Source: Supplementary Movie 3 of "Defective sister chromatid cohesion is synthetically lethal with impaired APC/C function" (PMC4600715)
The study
The authors use siRNA knockdown and drugs in cultured human cells to test how cells with normal or weakened sister chromatid cohesion respond when the APC/C, a ubiquitin ligase that acts in mitosis, is reduced.

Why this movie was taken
It is one of a set of example movies of chromosome behaviour in human RPE1 cells (retinal pigment epithelial line) expressing GFP-tagged histone H2B, which marks the chromatin (white on black here). Filming began two days after siRNA transfection. The caption does not give the siRNA; from the text and matching figure it is most likely APC3 (an APC/C subunit) alone, but this is not certain. Single fluorescence panel; a separate movie shows a DIC example. Images were taken every 3 min; the printed clock runs from 00:00 to 01:18, which fits hours:minutes over 27 frames. No scale bar is visible in the frames supplied.

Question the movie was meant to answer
How are the chromosomes arranged over time as the cell goes through mitosis, and what becomes of the cell?

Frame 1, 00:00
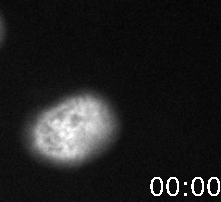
A single RPE1 cell is on its way into mitosis, seen only through H2B-GFP in its chromatin; spindle, kinetochores and membranes are unlabelled and must be inferred. Normally, condensin compacts the replicated chromosomes, the nuclear envelope breaks down, and microtubules capture kinetochores and draw the chromosomes to the metaphase plate. Cohesin rings hold sister chromatids together against that pull. While any kinetochore lacks attachment, the spindle checkpoint restrains the APC/C; once all are attached, the APC/C with Cdc20 tags securin and cyclin B for destruction, freeing separase to cut cohesin and letting the cell exit mitosis. If APC3 has been depleted, as is likely here, this last step should be slow, and cohesion would have to withstand spindle tension for longer. The experiment asks whether the plate holds and whether the sisters still part cleanly.

At present the chromatin still fills a smooth-edged oval, so the envelope is probably intact. Its texture is uneven, with dense clumps between darker gaps, some of which may be nucleoli, and no separate chromosomes can be made out. This fits late G2 or early prophase, although interphase heterochromatin could look similar; only progress into condensation will settle it.

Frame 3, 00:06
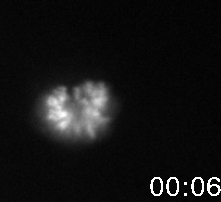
The cell has gone from prophase into prometaphase within six minutes, which settles the earlier doubt: this was a nucleus about to divide, not interphase heterochromatin. At 00:03 the chromatin had drawn into coarse, winding threads, as expected from condensin activity, but still kept the smooth nuclear outline. By 00:06 that outline is gone and stubby chromosome arms jut from a smaller, ragged mass, so the envelope most likely broke down between 00:03 and 00:06.

The chromosomes now lie mostly around a chromatin-poor centre, open on one side. In RPE1 cells, early prometaphase chromosomes are known to form a ring around the young spindle, which excludes their arms, and microtubules probably occupy this gap. The two brighter sides are not separating sisters: dimmer chromatin still joins them, and no plate has formed. Entry thus looks unhindered, as expected if APC/C loss acts mainly later; the checkpoint is presumably active.

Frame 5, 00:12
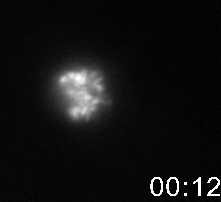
The spindle is still gathering the chromosomes: the cell remains in prometaphase, with no metaphase plate six to nine minutes after the likely envelope breakdown. The chromosomes packed into a smaller mass by 00:09, while still in two dense groups around a dimmer middle. By 00:12 the mass is rounder, chromatin crosses much of its former gap, and the densest groups lie roughly at right angles to where they were. The spindle with its chromosomes has probably turned or tilted, as is common in rounding cells, although chromosomes exchanging places, or a different focal level, could look similar.

Kinetochore motors and growing microtubule attachments probably draw the centromeres inward, while chromokinesins push the arms out; the short arms still jutting from the edge fit this. Attachments are probably incomplete, so the checkpoint should still hold back the APC/C. This timing is ordinary for RPE1 cells, so nothing yet reveals a loss of APC3.

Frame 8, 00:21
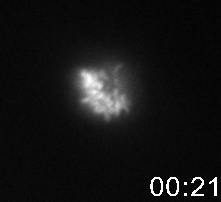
The chromosomes first congress and then begin to lose that order. By 00:15 the spindle had drawn most of them from a round mass into a rough band, probably an early plate seen partly from the side. Opposing pulls on sister kinetochores, helped by plus-end motors such as CENP-E, normally bring chromosomes to the equator. The band then turned to lie obliquely by 00:18, so the spindle is probably rotating. Even at its tightest it was more than half as wide as it was long, whereas the plate of a normally dividing cell in the same study narrows to about a quarter of its length. Alignment was therefore probably never complete, although tilt could account for some of the width.

By 00:21 the band has loosened, with protruding arms and a faint thread of chromatin well off one side. Chromosomes may be starting to leave the plate, because cohesion or kinetochore attachments are giving way, or they may never have been firmly placed there; further tilt could look similar. Any unattached kinetochore would keep the checkpoint active. The cleft at 00:18 ran across the band and had closed by 00:21, so it was not sister separation. At 15–18 minutes after envelope breakdown, a slow wearing-out of cohesion is an unlikely cause on its own: RPE1 cells treated with a CENP-E inhibitor scattered only after about six hours (PMC3149067).

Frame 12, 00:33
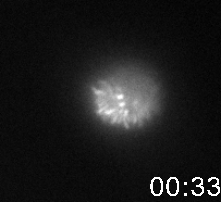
The chromosomes have scattered out of their rough band. Between 00:21 and 00:27 the area they cover grew by about half and then stayed wide, with separate arms radiating outward and chromatin haze spreading across much of the rounded cell. The study's companion DIC movie, which matches this cell's position and shape, is titled as an example of chromosome scattering, so the spread is unlikely to be only a change of view.

The arrangement resembles a prometaphase rosette, with arms pushed to the rim and compact dense spots further in, probably chromosomes seen end-on. A bipolar spindle may therefore still be holding many of them. In human-cell rosettes most kinetochores are attached only laterally and still carry the checkpoint protein Mad2 (PMC5832872), so a spread like this could keep the APC/C off. The blurred side shows that part of the group lies at another depth, so the spindle has probably tipped as well; in other cells, scattering is also accompanied by spindle rotation (PMC3149067). Soluble H2B-GFP may add to the haze.

H2B-GFP cannot show whether the scattered chromosomes are paired sisters or single chromatids, so failing cohesion and failed congression both remain possible. No division into two sets is evident at 27–30 minutes after envelope breakdown, when the study's normal cell has already begun anaphase.

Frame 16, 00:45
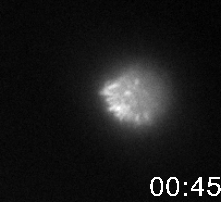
The chromosomes remain scattered and the cell is still held before anaphase, now 39–42 minutes after envelope breakdown. From 00:36 to 00:45 they cover nearly the same wide area as before, so no compact plate has returned. What shifts is the part in focus: an oblique row of arms at 00:36, then an arc of outward-pointing arms with compact spots on its inner side by 00:39–00:42. The spindle is probably rocking, perhaps because dynein at the cortex pulls on astral microtubules, while chromosomes may also be moving within the group.

By 00:45 individual arms are harder to distinguish. Focus or further tilt is the likeliest cause; two sister sets parting along the viewing axis could look similar, but no second set is evident.

The delay is now convincing, since the normally dividing cell in this study entered anaphase about 18–27 minutes after breakdown. Scarce APC/C would degrade securin and cyclin B slowly. Scattered chromosomes would add a second brake, because single chromatids or poorly attached kinetochores reactivate the checkpoint (PMC3492190). This movie reports neither APC/C activity nor cohesion, so the two cannot be separated here.

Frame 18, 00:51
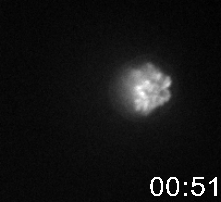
The scattered chromosomes have drawn together, and the cell has probably entered anaphase. At 00:48 they form one filled disc, sharp nearly all round, covering about a third less area than at 00:45. The disc looks like a plate seen face-on, with the spindle axis nearly along the line of view. A flat plate cannot look wider when tilted than it does face-on, so its smaller size supports real spreading over the previous twenty minutes, although defocus had added some breadth. How the chromosomes regathered in under three minutes is not shown; restored attachments are one possibility, and the first shortening of anaphase seen end-on is another.

By 00:51 the chromatin has drawn into a smaller, lumpier cluster of thicker, merging arms, with an out-of-focus glow beyond one side. The companion DIC movie already shows two overlapping rounded bodies at this moment, as expected if the cell is dividing along the viewing axis. Anaphase has therefore probably begun, 42–48 minutes after envelope breakdown, so enough APC/C was active to destroy securin and free separase. The glow could belong to the sister set or to a tilted part of the set in focus.

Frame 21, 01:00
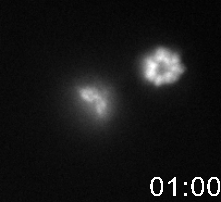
The cell has parted its chromosomes into two sets, so its scattered mitosis was delayed rather than blocked. A faint, deep glow appeared away from the in-focus chromatin at 00:54, and by 01:00 it had come into focus as a curved second mass, the sister set. The companion DIC movie of the cell shows two daughter bodies pinched apart by 00:54. In the study's normal cell the furrow reached that stage within six minutes of anaphase onset, so anaphase here had probably begun by 00:51, about 42–48 minutes after envelope breakdown.

The in-focus set opened into a ring, seen nearly along the spindle axis, with microtubules probably filling its hole. The second set, seen more edge-on, curves with its hollow side away from its sister, as chromosomes gathered around a pole do. The ring's arms shortened and merged by 01:00, suggesting late anaphase or telophase. No lagging chromosome or bridge is visible, though depth could hide one. Enough APC/C evidently acted. Two compact sets suggest that the spindle regained control of most chromosomes, but they do not prove that every sister pair stayed joined or that the shares are equal.

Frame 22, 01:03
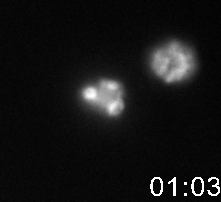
The two daughter chromosome sets have probably reached telophase and begun rebuilding nuclei. The projected gap between them hardly changed from 01:00 to 01:03, although both shifted the same way, so spindle elongation has probably slowed or stopped, unless they are still parting in depth.

The former ring is broader, with softer, dimmer chromatin and its central hole narrowed to an uneven cleft. As Cdk1 activity falls, phosphatases normally promote chromatin loosening and envelope reassembly, while BAF helps hold the chromosomes together as a single nucleus. Focus has moved toward the sister set, however, so blur explains some of this softening.

The sister set now shows three dense lumps joined by dimmer chromatin. These are probably parts of a tilted, folded disc stacked in depth. A lobed nucleus could look similar, and would be plausible if chromosomes that had scattered reached the pole unevenly. All three remain connected, so they are not clear micronuclei. No chromatin bridge is visible between the sets. H2B-GFP does not show the membrane, but the companion DIC movie shows two separate daughter cell bodies around these sets.

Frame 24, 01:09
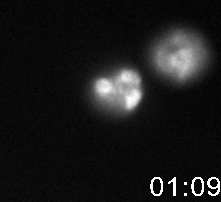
Both daughter chromosome sets are probably rebuilding nuclei in telophase, and the phase of moving apart seems to be over. The space between the sets narrowed from 01:03 to 01:09, mainly because the lobed set moved toward its sister. This supports my suggestion that spindle elongation had stopped. In other cultured cells, daughter nuclei often draw closer as cytokinesis finishes and the cells respread, but a tilt of the pair could also shorten the projected distance.

The lobed set has become somewhat larger, with a smoother outer edge, as expected if envelope is sealing around loosening chromatin and import is swelling it. Its three dense regions have persisted for six minutes and remain joined around a dimmer middle. A folded or ring-like nucleus is therefore more likely than separate micronuclei, though haze along one side shows that some chromatin lies out of focus. The sister set looks broader and fainter, but it has left focus, so its decondensation cannot be measured. No bridge is visible.

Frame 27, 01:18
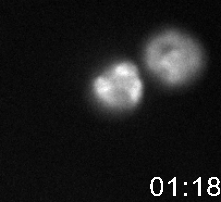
Both daughters are rebuilding single nuclei. The three dense lumps of the lobed nucleus have become less prominent and now sit near its rim, while chromatin fills the space between them and a rounded outline closes around all three. This supports one folded or lobed nucleus over separate micronuclei, and fits chromatin loosening inside an envelope that is probably sealed and importing protein. Some of the filling-in is haze coming into focus.

The sister nucleus is rounder and clearer-edged, with a persistent chromatin-poor patch that could be a remnant of the ring's hole or a forming nucleolus. It has moved closer to the lobed nucleus, continuing the approach seen earlier. The companion DIC movie shows why they now look more nearly level: the sister's cell had flattened first, and the lobed nucleus's cell is now spreading beside it.

The cell thus scattered its chromosomes after a rough alignment, regathered them, and divided them into two nuclei after a moderate delay, without a visible bridge or separate micronucleus. Scattering therefore did not commit this cell to arrest or death. If APC3 was depleted, enough APC/C remained for exit, but neither the cause of the scattering nor the accuracy of chromosome sharing is shown.

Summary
Dividing cells condense their chromosomes and align them on a spindle while cohesin holds sister chromatids together. The APC/C then destroys securin and cyclin B, allowing sister separation and mitotic exit. In this RPE1 cell, H2B-GFP showed chromatin condensing within a smooth nucleus at 00:00–00:03. That outline was lost by 00:06, so the envelope probably broke down between 00:03 and 00:06. The chromosomes formed a ring and gathered into a rough band at 00:15–00:18, but never into the narrow plate of the study's normal cell. From 00:21 they loosened, and at 00:24–00:45 they lay scattered over a much wider area, with arms radiating outward, while the spindle probably also tilted. By 00:48 they had regathered into a compact disc seen face-on. Anaphase had probably begun by 00:51, about 42–48 minutes after breakdown, against roughly 18–27 minutes in the normal cell. Two sets were clear by 01:00, and by 01:18 two nuclei lay close together. The spindle, envelope, cohesion and APC/C activity were inferred; the cell bodies are visible only in the companion DIC movie.

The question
The chromosomes passed from a prometaphase ring (00:06) to a rough band (00:15–00:18), then scattered (about 00:21–00:45), regathered (00:48), and were divided into two sets (00:51–01:00) that formed two daughter nuclei (01:03–01:18). The cell therefore survived scattering and divided rather than arresting or dying. The scattering reading rests on the widened chromosome area, which exceeds the later face-on disc, and on the companion DIC movie, which shows the same cell and is titled as scattering followed by cell division. Tilt and defocus add to the apparent spread, so its true extent is uncertain. If APC3 was depleted, the remaining APC/C sufficed for exit. One cell without a knockdown measurement or confirmed siRNA cannot show what caused the scattering and delay. Small lagging chromosomes, unequal sharing and later daughter fate could be missed.

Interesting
First, the chromosomes scattered within about 20 minutes of envelope breakdown and then regathered. RPE1 cells treated with a CENP-E inhibitor scattered only after about six hours (PMC3149067), so cohesion wearing out during a long arrest is an unlikely explanation alone. Weakened cohesion or congression that never became stable would fit better. I am fairly confident of the scattering, but not of the cause. Z-stacks with centromere and tubulin markers, comparing control, APC3-depleted and cohesion-weakened cells, would show whether the scattered chromosomes were still paired.

Second, one daughter kept three dense lumps from 01:03 to 01:18, while its sister looked rounder. This could be a folded disc seen obliquely, or a lobed nucleus built from chromosomes that reached the pole unevenly after scattering. I slightly favour the fold; z-stacks with lamin B1 and BAF markers, and chromosome counts in both daughters, would distinguish them.

Third, the daughter nuclei drew closer from 01:03 to 01:18. The companion DIC movie shows the daughter cells respreading unequally over this time, which probably brought them together and level, though tilt could still contribute. Three-dimensional distances alongside membrane and tubulin markers would tell.

